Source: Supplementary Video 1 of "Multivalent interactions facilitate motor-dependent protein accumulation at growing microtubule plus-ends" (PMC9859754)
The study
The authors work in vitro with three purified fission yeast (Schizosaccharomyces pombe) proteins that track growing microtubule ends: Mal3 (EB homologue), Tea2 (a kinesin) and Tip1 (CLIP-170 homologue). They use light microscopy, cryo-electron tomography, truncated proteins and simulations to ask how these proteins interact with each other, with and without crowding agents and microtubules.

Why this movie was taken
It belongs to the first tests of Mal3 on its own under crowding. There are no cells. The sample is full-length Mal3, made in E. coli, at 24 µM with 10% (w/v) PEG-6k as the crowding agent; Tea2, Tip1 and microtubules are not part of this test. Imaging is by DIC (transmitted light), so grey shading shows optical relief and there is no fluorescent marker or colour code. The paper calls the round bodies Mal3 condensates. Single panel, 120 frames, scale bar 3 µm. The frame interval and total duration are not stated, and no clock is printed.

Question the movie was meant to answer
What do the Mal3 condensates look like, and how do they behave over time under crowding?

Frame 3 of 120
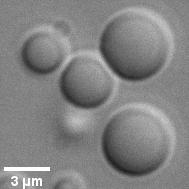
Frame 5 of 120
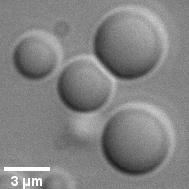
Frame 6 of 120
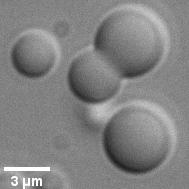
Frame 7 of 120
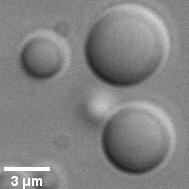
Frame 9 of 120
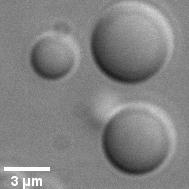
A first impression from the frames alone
Wide flat facets between unfused condensates need more than a thermal nudge: either attraction across the film or very low surface tension. Frames: the first pair shares a straight bright seam about 2 µm long before fusing. In frames 103-109 the merged condensate's rim is visibly straightened where the smaller one sits. Established: flattening a droplet works against its Laplace pressure, and depletants such as PEG attract large bodies at short range. Inference: a facet nearly as wide as the droplet radius is hard to get from random collisions unless tension is extremely low, so the pair may sit in a sticky but unfused state, like adhering emulsion droplets. The large partner's flattening fits the higher internal pressure of the smaller one. The notes stress drainage but do not ask what force presses the surfaces together. A repulsive or slow film combined with depletion attraction could give this state.

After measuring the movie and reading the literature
Touching protein droplets flatten, then part or fuse
In one film, liquid droplets of the protein Mal3 pressed flat against each other in four brief contacts; two ended in merging and two ended with the droplets moving apart and round again, and what pressed them together was not measured.

Mal3 condensates are liquid drops. Before two merge, a film of PEG solution between them must drain. The first reader saw flat faces between unmerged drops and argued that something must hold or press them. The tests that would settle the cause (tension, viscosity, z-stacks, varied PEG) cannot be run on one DIC movie.

The flattening is there, in fewer frames than claimed. I compared the big drop's facing rim with its undeformed shape. Unpressed frames shift by 0.4 px or less, but merely close frames already shift by 0.8-1.2 px, probably halo. Above that level stand frames 108-110 (-1.8 to -2.4 px) and 37, 38 and 43 (-2 to -3 px). For the first pair, frames 2-5, the shift is -1.4 to -1.6 or -2.2 to -3.0 px depending on a borrowed template, starting from 0 or -0.8 in frame 1. Frames 103-107 fall within the halo level, so the reader's second range largely fails. A 2 px dent is a facet about 1.6 µm wide. An independent test, adding images of undeformed drops, also fails in the pressed frames, but is not specific: some unflattened frames score as high as the first pair.

Thus there are four pressed episodes in two pairs. Two fused. Two, missed by the reader and both from one pair, released: after frame 43 the gap opened by about 7 px in a frame and the rim returned. Flattening does not commit a pair to fusion, which is hard to square with strong adhesion.

What presses them is untested. Weight looks too small under an assumed density, and neighbours do not move together. A 5 kT push needs a tension below about 0.1-0.4 µN/m. Yet merged drops round up within about one frame, near 1 s, which at 0.1 Pa s (PMC8514506) implies about 0.7 µN/m. So the reader's either/or survives: very low tension with a thin liquid, or some attraction. I give 50% to soft contact and 27% to attraction. Tilt remains possible: my truncated-sphere model fits frames 109-110 poorly, and the seam bends opposite to the reader's pressure argument, though optics may bias that.

Fig. 1d shows frame 110 without comment on flattening and omits the other pressed frames. I found no tension or contact geometry in the passages read. The nearest opened paper, PMC13183982, measures force before bridging but does not image facets. Flattened films are textbook emulsion behaviour. What is new is one Mal3 field with two releases: a lead, not a result.

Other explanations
1. Depletion or other attraction across the film, as in adhering emulsion droplets (about 27%). For: the energy argument if tension is 0.7 µN/m or more; apparent overlap grows over frames 107-110 up to fusion; 10% PEG is present. Against: 2 of 4 pressed episodes released; the left and middle droplets reached a gap of -0.2 px in frame 3 and were 5 px apart in frame 4. Weak attraction (a few kT) plus low tension is not excluded.
2. Spheres at different heights overlapping in projection, with DIC halo (about 13% as the main cause in the 10 pressed frames; it is my explanation for the straight look of 96 and 102-107). Against: the facing rim is displaced beyond the halo level of close frames and no see-through lens is seen, whereas a really overlapping out-of-focus body shows through the lower droplet in frames 11-15. For: the small droplet changes focus, the first pair exceeds the halo level only modestly with one template, and my truncated-sphere model fits frames 109-110 poorly (15.5-16.1 against 17.8-19.9 undeformed).
3. Solute-gradient propulsion pressing droplets together (about 5%). Reported for enzyme-loaded BSA droplets, not seen there below 25 µm radius.
4. Coalescence already begun at the seam (about 5%). Against: the bright/dark seam persists to frame 5 and is gone in frame 6 when the neck opens; it cannot explain the released contacts.

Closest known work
Nearest opened: PMC13183982 (by keyword): two PLL:dT40 droplets pushed together by a scanning probe; force stays near zero until first contact, then a bridge forms after a measurable time. Same: the moment between contact and merging. Differs: driven approach, no imaging of the bridge, no flattened or released contacts in the passages read.
PMC8514506 (by keyword): condensate fusion, tension 57-106 pN/µm, literature lows about 1 pN/µm and 0.1 Pa s. Differs: passages read do not treat flattening before fusion.
PMC10586374 (by keyword): tensions as low as about 1 µN/m; BSA droplets 100 µN/m. Differs: droplet on surface.
PMC11082165 (by keyword): BSA droplets swim towards each other; quotes 0.1-100 µN/m. Differs: gradient-driven, larger droplets.
PMC12661437 (by keyword): EB1/EB3 droplets in PEG, nearest protein; no contact flattening in the passages read.
PMC11243323 (by keyword): long coalescence times of millimetre-scale water droplets at an oil-water interface.
PMC13725418 (search abstract only): oil droplets glued by protein nanoparticles; adhesion by another agent.
Flattened films before coalescence are established emulsion physics (background knowledge, not opened). Left as new: an instance in Mal3 condensates, with two releases in one pair.

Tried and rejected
First superposition failed its control because templates contained neighbouring rims; redone. Superposition residual alone rejected as a detector, since unflattened frames 12-15, 33, 39 and 101 also score 8.5-14.6. A parametric sphere model leaves ring residuals and its radii may be 1-4 px too large (merged volume comes out too small), so absolute overlap is uncertain; an overlap of -0.8 to +2 px is within that error. Film thickness from the truncated-sphere fit is not trustworthy: the best fit for unpressed frames 96 and 100 also included a film, and frames 109-110 fit poorly. Film curvature: the seam bulges towards the small droplet, opposite to the reader's idea that the smaller droplet's higher pressure pushes into the big one; DIC shear and tilt bias this, so it gives no support. Gravity and shared flow judged unlikely under stated assumptions.

